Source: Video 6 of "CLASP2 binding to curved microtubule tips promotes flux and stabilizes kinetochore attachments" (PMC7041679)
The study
The authors deplete CLASP1 and CLASP2 from human U2OS cells by RNAi and express RNAi-resistant CLASP2γ, either normal or with particular domains mutated, to test what each domain does in mitosis.

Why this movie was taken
It is one of a series with one movie per CLASP2 version. Here the cell, after CLASP1 and CLASP2 RNAi, expresses the IP12-3eeaa mutant, altered both in the SxIP motifs (used to bind EB proteins at growing microtubule ends) and in the TOG3 domain. Left panel, merge: H2B-GFP (chromosomes/DNA) green, mRFP-CLASP2γ mutant red, microtubules magenta (20 nM SiR-tubulin). Right panel: H2B-GFP alone, in white. The line also carries photoactivatable GFP–α-tubulin. Live spinning-disk confocal imaging, 60× objective, 37°C; 11 planes 1 µm apart, every 2 min. Printed clock in hours:minutes, 00:00 to 01:14. No scale bar is given for the movie.

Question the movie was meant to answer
In a cell relying on this mutant, how do the chromosomes behave through mitosis, how long does each stage take, and how are the chromosomes distributed at division?

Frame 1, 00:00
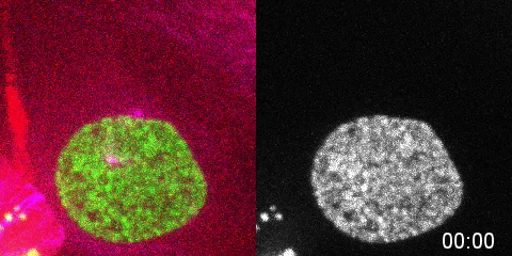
This human U2OS cell is about to divide, and it must capture its chromosomes on spindle microtubules and share them equally. In other work, CLASPs favour microtubule growth by suppressing catastrophe and promoting rescue. At kinetochores they help attached plus ends keep adding tubulin, which supports poleward flux and spindle length. With CLASP1 and CLASP2 depleted, this cell relies on a CLASP2γ that should neither track growing ends through EB proteins nor use TOG3 normally. Its kinetochore-targeting region is presumably intact, so the experiment asks whether what remains can support alignment, timely anaphase and accurate segregation.

The cell is now in late G2 or very early prophase: H2B-GFP fills one large, smooth-edged nucleus with coarse, granular chromatin, and no separate chromosomes are resolved. The chromatin may be starting to condense, but one frame cannot show that. SiR-tubulin marks a focus over the nucleus and a second at its edge, probably two centrosomes already moved apart, ready to nucleate the spindle. The mutant CLASP2γ is weak and diffuse in the cytoplasm, with no visible comets or kinetochore spots. The much brighter neighbour, with compact H2B-positive bodies, is possibly a dying cell and not the subject.

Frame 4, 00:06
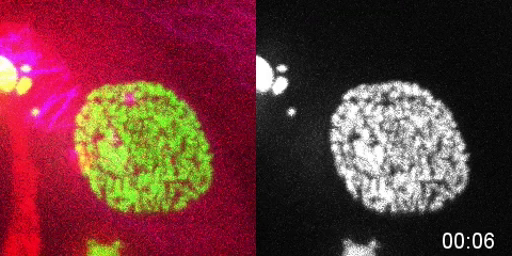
The cell has committed to prophase and is compacting its DNA into chromosomes. H2B-GFP chromatin changes little in the first two minutes, becomes clumpier by 00:04, and by 00:06 forms bright, thick threads with dark gaps between them and a knobbly nuclear edge. This settles the earlier doubt about condensation. Condensin II, activated by rising CDK1–cyclin B, probably drives it. The chromosomes still keep the rounded nuclear outline and no spindle has invaded them, so the envelope is probably intact.

The two SiR-tubulin foci stay separate, supporting separated centrosomes, but their projected distance changes. It widens until 00:04, when one focus sits on the nuclear rim, slightly denting it, perhaps as dynein pulls the centrosome against the envelope. By 00:06 the foci lie about a third closer and both overlie the nucleus, one of them faint. The nucleus shifts in the same two minutes, so the centrosomes may be migrating over the envelope, or nucleus and centrosomes may be rolling together so that the axis tilts.

The mutant CLASP2γ still shows no clear kinetochore or microtubule-end enrichment. Prophase entry therefore looks normal, but says little about the mutant, whose kinetochore role has yet to be tested. The bright neighbour's sudden shift between 00:04 and 00:06 is not part of this division.

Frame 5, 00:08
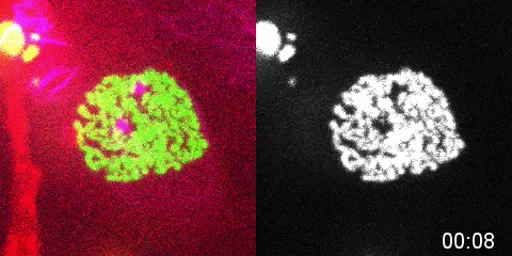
The cell has most likely just broken down its nuclear envelope and entered prometaphase. The H2B-GFP mass loses its smooth rounded outline within two minutes: thick, looped chromosomes now project separately from a ragged edge, with wide gaps between them. The whole set also covers about a quarter less area. In other U2OS work, actomyosin on envelope remnants draws chromosomes inward at this step, largely without microtubules (PMC6634967), a possible cause here. No envelope marker is present, so breakdown is inferred.

SiR-tubulin now marks two much brighter, compact foci, each in a chromosome-free pocket, consistent with young asters growing among the chromosomes and pushing arms aside. They keep the short projected separation already reached at 00:06, so the poles drew together, or tilted along the viewing direction, before the envelope broke down rather than because of it. No bipolar spindle is resolved yet.

The mutant CLASP2γ still shows no distinct kinetochore or pole enrichment. Its real test, supporting attachment and spindle growth, starts now.

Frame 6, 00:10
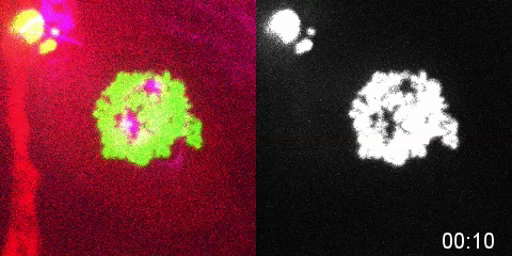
The cell is now in prometaphase, building a small bipolar spindle and drawing its chromosomes in around it. SiR-tubulin no longer marks only two foci: microtubules now arc between them, enclosing an oval among the chromosomes. The H2B-GFP set covers nearly a third less area than two minutes ago, and most gaps between arms have closed. The edge is now knobbly, which supports the inferred envelope breakdown. Continued contraction around envelope remnants and dynein-driven pulling along captured microtubules could both be gathering the chromosomes, along with further condensation.

One small cluster lags at the margin beside a new notch, probably chromosomes that are not yet well captured. Faint SiR-tubulin lies just outside the notch, but I cannot tell whether those microtubules reach them.

The SiR-tubulin focus nearer the centre is larger, its chromosome-free pocket elongated, as expected if its aster is growing. The two poles move only slightly apart in projection. Poor CLASP-dependent microtubule growth could keep a spindle short, but so could tilt, and it is too early to blame the mutant. Overlapping signals hide any CLASP2γ enrichment there.

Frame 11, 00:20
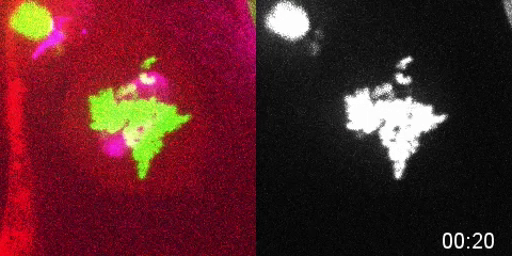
The cell has pushed its spindle poles apart and is moving many chromosomes toward the equator, though it is still in prometaphase. Between the two SiR-tubulin poles, projected distance grows about 1.6-fold, mostly by 00:16, then slows. Eg5-driven sliding of antiparallel microtubules probably contributes, but rotation out of a tilted axis could too, so the earlier closeness need not have been a growth defect. The cell body has also rounded up, as the diffuse CLASP2γ filling its cytoplasm now shows.

As the asters enlarge, their pockets open outward and chromosomes gather between the poles in an irregular band. The cluster that lagged at the notch soon rejoins the mass. Alignment is uneven: a wedge of chromosomes still stretches from the band past the lower pole, and at least two bodies remain at or beyond the upper pole. These probably await CENP-E-driven congression or stable attachment. CLASPs bind CENP-E in other work, but some polar chromosomes about 12 minutes after breakdown need not mean a defect, so whether they persist matters.

The CLASP2γ mutant shows no clear kinetochore enrichment. Normal CLASP2γ shows none in its own movie either, so this does not reveal mislocalisation.

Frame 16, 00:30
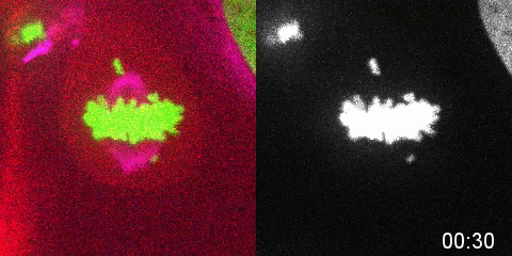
The cell has brought nearly all its chromosomes to the spindle equator, but one still sits behind the upper pole, so this is late prometaphase with an almost complete plate. The wedge of chromosomes beside the lower pole draws in by 00:28. Of the two bodies at the upper pole, the inner one leaves after 00:24 and merges with the plate by 00:28, plausibly carried by CENP-E. The outer one stays behind the pole and follows it as the spindle turns, so microtubules probably hold it there without bi-orientation.

A small H2B-GFP body is distinct near the lower pole by 00:28: a chromosome, a fragment or debris.

SiR-tubulin shows two half-spindles squarely flanking the plate, with little further lengthening. The spindle does not shrink either. U2OS spindles lacking CLASPs elongated and then contracted after release from a monopolar block (PMC4265759), so the mutant may still support spindle length, though the assays differ.

Mutant-supported congression is therefore extensive but incomplete about 22 minutes after inferred breakdown. Unattached kinetochores on the polar chromosome would keep the checkpoint active; anaphase has not begun. CLASP2γ remains diffuse.

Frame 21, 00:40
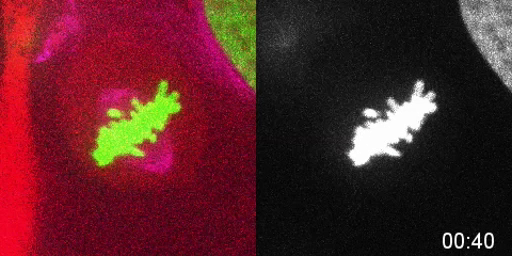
The cell has finally pulled its polar chromosome in toward the equator while swinging its spindle round by roughly 40°, so this is very late prometaphase. The chromosome stays just behind the upper pole until 00:36, overlaps that half-spindle at 00:38, and lies beside the plate at 00:40. A long wait then a fast transit suggests that its kinetochore finally engaged spindle microtubules productively, perhaps with CENP-E carrying it. The mutant therefore did not prevent this congression, though whether the chromosome is now bi-oriented cannot be seen.

The small H2B-GFP body near the lower pole approaches the plate by 00:34, retreats at 00:36, then reaches its edge by 00:38 and is no longer distinct. This favours a small chromosome or fragment moved by spindle microtubules over debris.

Cortical dynein pulling on astral microtubules probably drives the rotation. The plate narrows but stays ragged, with arms or loosely aligned chromosomes projecting. SiR-tubulin pole separation barely changes. About 32 minutes after inferred breakdown anaphase has not begun, consistent with a still-active checkpoint.

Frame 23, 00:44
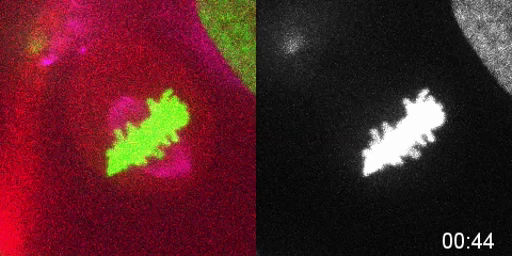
The cell has gathered its last visible separate chromosome into the plate and now looks to be in metaphase. The late polar chromosome, still apart from the plate at 00:40, can no longer be told from it at 00:42 and has not reappeared at 00:44. Full congression therefore took about 34 minutes after inferred envelope breakdown, which is slow but achieved with the mutant CLASP2γ as the supplied version.

Short H2B-GFP projections remain on both faces and change between frames. They are probably chromosome arms moving as their attached kinetochores shift, although a poorly bi-oriented chromosome inside the dense plate would be hidden.

The spindle has stopped its large rotation, with SiR-tubulin half-spindles still flanking the plate at little-changed separation. No sister sets have parted. If the last kinetochores have just attached, the checkpoint may now be switching off, since APC/C needs time to degrade securin and cyclin B. Alignment alone does not show that attachments are correct. CLASP2γ remains diffuse.

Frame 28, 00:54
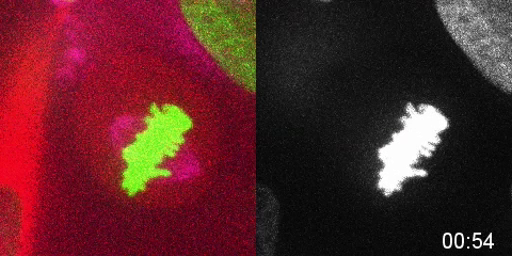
The cell is holding its chromosomes at metaphase and has not started anaphase. This is about 46 minutes after inferred envelope breakdown and 12 after the last separate chromosome joined the plate. No sister sets part and no chromosome returns to a pole, so attachments made with the mutant CLASP2γ hold the plate together.

The spindle is still moving: the plate tips one way by 00:48, then swings back past its starting angle by roughly 15° by 00:54, its SiR-tubulin half-spindles turning with it. Shifting cortical dynein pull on astral microtubules could do this. The poles stay about equally far apart, so the spindle is turning without elongating.

One H2B-GFP projection toward the lower pole lengthens from 00:52 to 00:54. It could be a trailing arm or a poorly bi-oriented chromosome.

The wait is compatible with slow APC/C action after late alignment, or with a few unstable attachments that keep the checkpoint signalling; no checkpoint marker distinguishes these.

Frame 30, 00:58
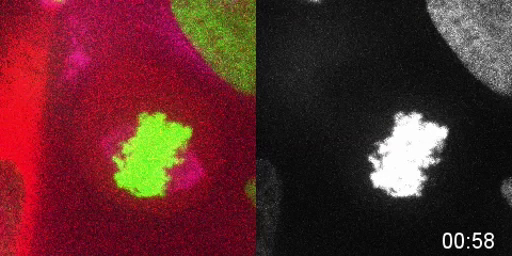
The cell has probably just entered anaphase. The plate is still compact at 00:56. Within the next two minutes the H2B-GFP mass broadens by a quarter to a third along the spindle axis, and slightly dimmer patches appear in its middle. That sudden widening fits separase cutting cohesin, so that sisters start moving apart on shortening kinetochore microtubules. No continuous gap divides two sets yet. A tilted plate could also look broader, but tilt should bring the poles closer in projection, and the tips of the SiR-tubulin half-spindles instead lie slightly farther apart, by under a tenth.

If this is anaphase, it starts 48–50 minutes after inferred envelope breakdown and about 14–16 after the last separate chromosome aligned. The checkpoint must then have been satisfied, favouring slow congression as the main source of delay.

The projection toward the lower pole persists at 00:56 but can no longer be distinguished, so whether it was poorly bi-oriented is unresolved. Equal segregation also remains untested.

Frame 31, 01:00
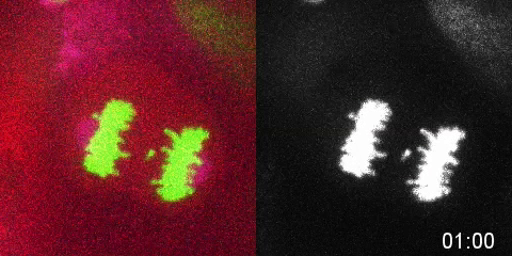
The cell is now clearly in anaphase: separase has released the sister chromatids, and the spindle has carried them into two well-separated H2B-GFP sets within two minutes. This confirms the suspected onset at 00:58. The SiR-tubulin poles are roughly 1.3 times farther apart than at 00:58, so spindle elongation (anaphase B), probably by midzone sliding and cortical pulling, already contributes alongside kinetochore-microtubule shortening. Chromosome arms trail back toward the midzone, as expected when kinetochores lead. Cleavage may be starting too: the cell outline, filled by diffuse CLASP2γ, shows a first shallow indentation between the sets.

One small H2B-GFP body is left between the sets, nearer the lower pole's set, with no visible thread joining it to either. It covers roughly half the area of the earlier polar chromosome, as expected of a single chromatid. It could be a lagging chromatid whose kinetochore is bound to both poles. Such merotelic attachment can escape the checkpoint, and in other work CLASPs help correct it. It could also be a fragment lacking a kinetochore, perhaps the small body seen earlier.

The two main sets look similar in size, but equal chromosome numbers cannot be shown. The mutant CLASP2γ shows no distinct midzone enrichment.

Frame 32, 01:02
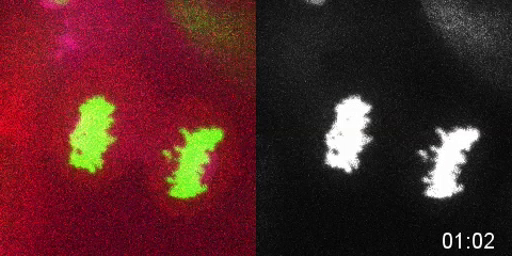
The cell is in late anaphase and has begun to cleave. The diffuse CLASP2γ that fills its cytoplasm now outlines two rounded lobes joined at a waist between the sister sets, so a furrow, presumably a RhoA-driven actomyosin ring, has cut in deeply within two minutes.

The distance between the two H2B-GFP sets grows about 1.4-fold. SiR-tubulin at the outer faces of the sets moves apart by well under a tenth as far as it can be followed, although the upper pole overlaps its chromosomes. Most of this step therefore probably comes from sisters moving closer to their poles on shortening kinetochore microtubules, with less spindle elongation than in the previous two minutes.

The small H2B-GFP body is not stranded: it leaves the middle and keeps pace with the lower pole's set, ending just behind its trailing arms. This weakens a balanced two-pole attachment. It fits a lagging chromatid attached mainly to the lower pole, perhaps merotelic with the weaker side giving way. A fragment towed by an unresolved DNA thread is also possible.

With the mutant CLASP2γ, anaphase movement is therefore vigorous. Whether the body joins that daughter nucleus, or forms a micronucleus, is still open.

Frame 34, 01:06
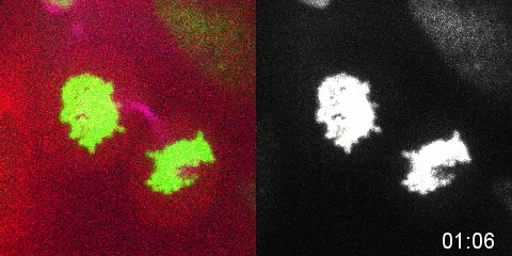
The cell is completing cleavage as it enters telophase. Diffuse CLASP2γ outlines two rounded daughters pressed together at a narrow cleft. Across the cleft, SiR-tubulin marks a microtubule bundle by 01:04, which by 01:06 is a brighter, curved strand. This is expected when the furrow squeezes the PRC1-bundled midzone toward a midbody, although no membrane or midbody marker shows how nearly complete ingression is.

The H2B-GFP sets stay about equally far apart after 01:02, so poleward separation has largely stopped, while their axis turns by roughly 15°. The lower pole's set curls into a C around its pole. The other broadens, with gaps in its middle, probably tilting toward the viewer, so its larger area does not show that it received more chromosomes.

The small H2B-GFP body is no longer distinct from the lower pole's set by 01:04, leaving only short projections there. It has probably joined that daughter, making a micronucleus less likely. The mutant CLASP2γ shows no clear enrichment on the midzone bundle.

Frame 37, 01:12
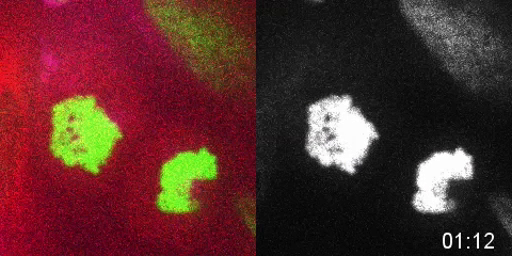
The daughters are in telophase, fusing the outlines of their chromosomes into masses that probably will become nuclei. The arms that projected toward the midzone shorten, and the H2B-GFP outlines smooth, first in the lower pole's set by 01:10 and more slowly in its sister. In other human cells, Ki-67 changes help chromosomes cluster at mitotic exit, while BAF crosslinks the DNA surface and membranes enclose it as CDK1 substrates are dephosphorylated. No envelope marker shows that here. The masses are not shrinking: both cover slightly more area than at 01:06, and the sister begins to dim, which could be early decondensation or focus. The lower set keeps its C shape, probably around its pole, so neither nucleus has rounded up.

The SiR-tubulin midzone bundle thins, and by 01:12 only a short stub beside the upper pole's daughter is visible. The furrow may have compacted it, or the rest may have tilted or left the imaged depth, so abscission cannot be inferred. The sets move only slightly farther apart.

No separate H2B-GFP body or DNA bridge is visible, further weakening the micronucleus possibility. Equal chromosome numbers remain unproven.

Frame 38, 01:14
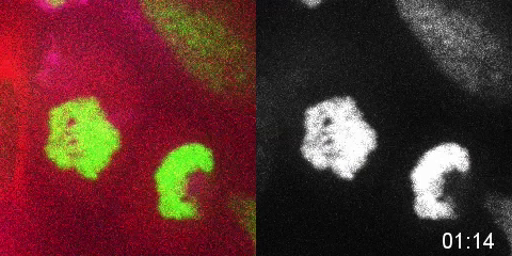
The daughters stay in telophase and are probably starting to loosen their chromatin. Both H2B-GFP masses cover nearly a tenth more area than at 01:12 and both dim, the upper pole's set more. Focus could contribute, but a nearby interphase nucleus does not dim with them, and normal CLASP2γ daughters show the same expansion and dimming in their own movie. The outlines also go on smoothing: the lower pole's set loses its last sharp projection and becomes a deeper C, while its sister's points blunt into rounded lobes. A sealing envelope would probably do this. The sets do not separate further, so poleward movement has ended, and neither nucleus has rounded up.

No separate H2B-GFP body or bridge appears, though a small micronucleus pressed against either mass would be hidden. With mutant CLASP2γ, this cell therefore needed about 34 minutes from inferred envelope breakdown to align its chromosomes and 48–50 to enter anaphase, against roughly 20 and 28 for the one cell shown with normal CLASP2γ. It then separated two broadly similar sets, with one transient laggard. Slow congression fits weakened CLASP function at kinetochore microtubules, but single cells cannot assign this to either mutated domain.

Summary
A dividing cell shares its DNA by attaching sister kinetochores to opposite spindle poles, holding anaphase until they attach, then pulling sisters apart. CLASPs normally support microtubule growth at those attachments. Here the cell condensed its H2B-GFP chromatin by 00:06, probably broke down its nuclear envelope by 00:08, and had a small bipolar spindle by 00:10. The spindle poles, close together in projection, moved apart by about 00:16. Most chromosomes then gathered at the equator, but one stayed behind a pole until 00:36 and joined the plate by 00:42. The cell held metaphase for about 14–16 minutes while its spindle swung without elongating. Anaphase probably began between 00:56 and 00:58, and two sister sets were clear at 01:00. A small lagging body followed the lower pole's set and was indistinct from it by 01:04. The cell outline, filled by diffuse CLASP2γ, pinched into two lobes by 01:02, and a narrow midzone microtubule bundle crossed the cleft by 01:06. By 01:14 the daughters were in telophase, their chromosome masses smoothing, expanding and dimming, with neither nucleus rounded up.

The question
The movie answers partly. Stage timing is fairly clear to within two minutes: about 34 minutes from inferred envelope breakdown to full visible alignment (00:08–00:42), and 48–50 minutes to anaphase (00:56–00:58). Companion movies, one cell each, put this in between: breakdown to anaphase took roughly 16 minutes without RNAi, 28 with normal CLASP2γ, 36 with the SxIP (IP12) mutant, and 62–64 with CLASP depletion alone or with the TOG2–TOG3 mutant (2ea-3eeaa). The mutant may therefore rescue partly. That would fit TOG2 being left unmutated, since in vitro TOG2 suppresses catastrophes while TOG3 mildly promotes rescue (PMC6035287). Chromosomes separated into two broadly similar sets (01:00–01:02), with one transient laggard and no visible bridge or separate micronucleus by 01:14. Equal chromosome numbers cannot be shown, because chromosomes overlap and the daughters lie at different orientations. Single cells cannot establish this ranking, and with no TOG3-only movie in the series the delay cannot be divided between SxIP and TOG3 loss.

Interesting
1. One chromosome stayed behind a pole until 00:36, then reached the plate within about six minutes. The limiting step may be gaining a productive attachment rather than transport. I am confident of the movement, not the cause. Labelling kinetochores and Mad1, and comparing CENP-E inhibition across CLASP2 versions, would test it.

2. A small H2B-GFP body, about half the area of that polar chromosome, lagged at 01:00 but kept pace with one set by 01:02. It could be a merotelic chromatid whose attachment resolved, or a fragment; I am unsure which, and cannot link it to the small body seen from 00:28 to 00:38. CENP-A labelling with faster imaging would separate these, and following the daughters longer would reveal a hidden micronucleus.

3. The spindle lengthened early and then held its length until anaphase while turning by roughly 40° before metaphase and swinging afterwards. U2OS spindles without CLASPs instead contracted after elongating, attributed to inward pull from kinetochore fibres (PMC4265759), so this mutant may still oppose that pull. The steady length and turning are clear; the link to CLASP2 is speculative, and cortical dynein could explain the turning. Measuring flux, spindle length and rotation across the rescue lines would test it.

